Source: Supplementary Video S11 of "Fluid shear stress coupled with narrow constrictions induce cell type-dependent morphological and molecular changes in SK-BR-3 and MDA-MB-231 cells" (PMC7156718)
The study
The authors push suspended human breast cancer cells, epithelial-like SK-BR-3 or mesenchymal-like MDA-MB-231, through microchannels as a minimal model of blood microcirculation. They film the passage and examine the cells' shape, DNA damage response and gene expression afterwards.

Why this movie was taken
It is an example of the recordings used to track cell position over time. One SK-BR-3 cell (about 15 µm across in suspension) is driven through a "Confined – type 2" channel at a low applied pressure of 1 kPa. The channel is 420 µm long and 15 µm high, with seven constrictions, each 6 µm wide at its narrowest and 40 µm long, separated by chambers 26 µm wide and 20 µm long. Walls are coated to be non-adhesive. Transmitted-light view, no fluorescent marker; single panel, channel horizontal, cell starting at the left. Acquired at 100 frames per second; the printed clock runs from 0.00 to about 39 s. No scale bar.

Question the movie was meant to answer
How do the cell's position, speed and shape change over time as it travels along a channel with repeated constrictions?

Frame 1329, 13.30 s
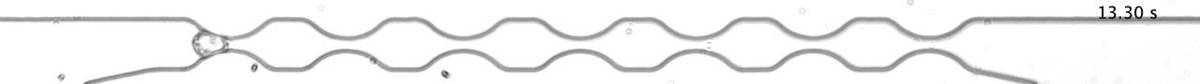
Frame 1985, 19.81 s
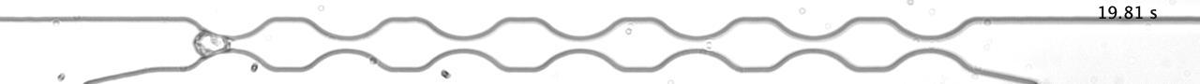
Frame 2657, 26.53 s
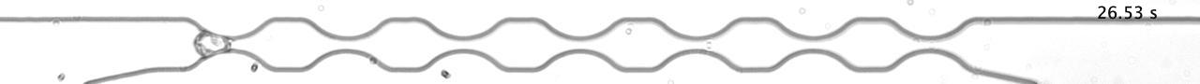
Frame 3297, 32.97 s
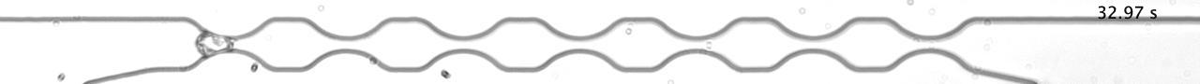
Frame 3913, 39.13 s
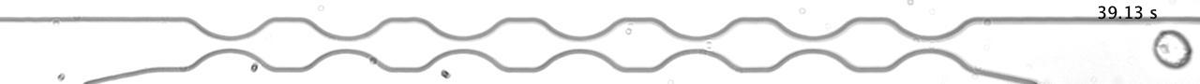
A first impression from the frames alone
Retained elongation alone may not explain the fast later gaps: at a similar body width, the cell seems far faster after the first gap. Frames and notes: around 34-36 s the part of the cell still upstream of the first throat is about 12 µm wide (rough estimate from the frames) and the cell creeps at about 1 µm/s. In the later chambers the body is again about 12 µm wide, yet it is squeezed through the same 6 µm throats in 0.13-0.22 s, slowing only to about 40-110 µm/s. Since it slows well below its near 1 mm/s free speed, it is still being deformed each time. Inference: matching the comparison by width removes much of the shape advantage, yet a speed difference of tens of times remains. That points to a cell that has softened or fluidised (for example broken actin or keratin links, or a nucleus already reshaped), in addition to keeping its shape. Other work shows cells can fluidise after large strain, so the process is known in general. A within-cell comparison at matched shape could measure it. Caveats: momentum of the flow, depth shape and the distribution of internal material are not matched.

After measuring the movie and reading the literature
First squeeze slower even at matched cell outline
In two of three filmed cancer cells, a cell lying in the same position with nearly the same outline moved several times faster through later gaps than through the first, but whether it had softened was not tested and the third cell gave a mixed result.

No test of cause was possible here: stiffness, rest time, cytoskeletal perturbation and depth are all missing. What can be tested is whether the same cell, with the same outline at the same place, moves faster in later gaps.

The cell is held for almost 38 s in the first gap, then passes the other six in about a second. The reader's raw numbers are right. At 35-36 s it creeps at 0.9 µm/s with a tail about 12 µm wide; in chambers it is 22-25 µm long and about 12-14 µm wide. But width is not a fair match. Early in throat 4 the cell is longer and its tail does not fill the channel, and there the ratio is 60. With head, tail and length matched, all three testable later throats (2, 6, 7) are 5-7 times faster than throat 1. A difference remains, though not tens of times.

S12c, another cell line at ten times the pressure, repeats it in 5 of 5 later throats. Throat 4 against throat 1 gives ratios of 11, then 4-5, then about 2 as the cell moves on. That narrowing is in this cell only; the main movie does not show it. S12d is mixed: faster in throat 2, then a stall in throat 3, with a clock at odds with the stated frame rate. So two of three cells support the finding. Whether later gaps get gradually faster is unresolved: S12c falls slightly from 0.016 to 0.010 s, within one frame.

It does not follow that the cell softened. A viscoelastic body that springs back quickly can be re-deformed quickly without broken links. A parked cell may lose its lubricating film. Depth is unseen: Figure 2a shows a round cell in the first chamber 10 ms after the film shows it narrow, probably a turn. Higher drive is unlikely, as inlet speed was not lower than outlet speed, but pressure was not recorded.

The paper already reports the slow first gap, smooth later ones, and a viscoelastic, plastic-memory reading (Figure 2). In what I read it does not compare speed at matched outline; Figure 1 was not opened. HL60 cells given time to recover show no first-gap effect (PMC4778142), which favours incomplete recovery; actin gels do soften under repeated strain (PMC3397976). Serial-constriction work I recalled was not found, so priority is open.

Varying rest time between gaps and holding time in the first, with actin disruption and a passive viscous droplet, would decide. This is a modest refinement of a reported result.

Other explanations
1. Softening or fluidisation (the reader's claim), about 17%. For: crosslinked actin gels soften under repeated strain (PMC3397976); a slight later speed-up would fit. Against: no stiffness measure; other history effects predict the same.

2. Lubrication or wall-friction history, about 17%. A cell parked for 37 s may drain its wall film; one arriving fast keeps a thicker film. For: later entries slow after arrival; S12d stalls in throat 3. Against: non-adhesive coating; untested.

3. Unmatched depth or nucleus position, about 10%. For: Figure 2a shows the cell round in chamber 1 at 38.02 s, 10 ms after the movie shows it about 22 x 12 µm; throat 2 interior looks different, so it probably turned. Against: in throats 6 and 7 interior marks lie as in throat 1 and the cell is still faster.

4. Higher drive later, about 3%. Inlet speed averaged at least 1.29 mm/s at the start and 0.82-0.93 mm/s at the exit; these stretches are not identical and pressure was not recorded.

5. Tracking or sampling artefact, about 3%.

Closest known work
Nearest: PMC7156718 (source, opened, passages and Figure 2): same slow-first, fast-later result and plastic memory. Left as new: the comparison at matched head, tail and length, in two cells.
PMC4778142 (opened, passages): HL60 through two successive constrictions; no effect of the first once recovery is complete. Differs: long rest, other cells, no outline matching reported in the passages.
PMC3397976 (opened, passages): actin/HMM gels soften under repeated strain and recover slowly. Differs: gels, no channels.
PMC10786721, PMC10366299 (abstract openings only): cancer cells in constrictions, experiment and models; not opened.
Serial-constriction work on cancer cells and monocytes in model capillary networks, recalled from memory, was not found by search and not tested, so priority is not established.

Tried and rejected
Width-only matching: rejected, since tail fit and length differ early on. Background-difference tracking of S12d failed on focus flicker; replaced by gradient tracking. S12d as a quantitative test: rejected for clock mismatch and jumps. Rounded final frame (22 x 19.5 µm) as recovery: not used, could be rotation. Skipped frames of the main movie could not be opened. My earlier statements that later throats show no progressive speed-up and that the curves converge generally were too strong and are narrowed. No creep model was fitted.

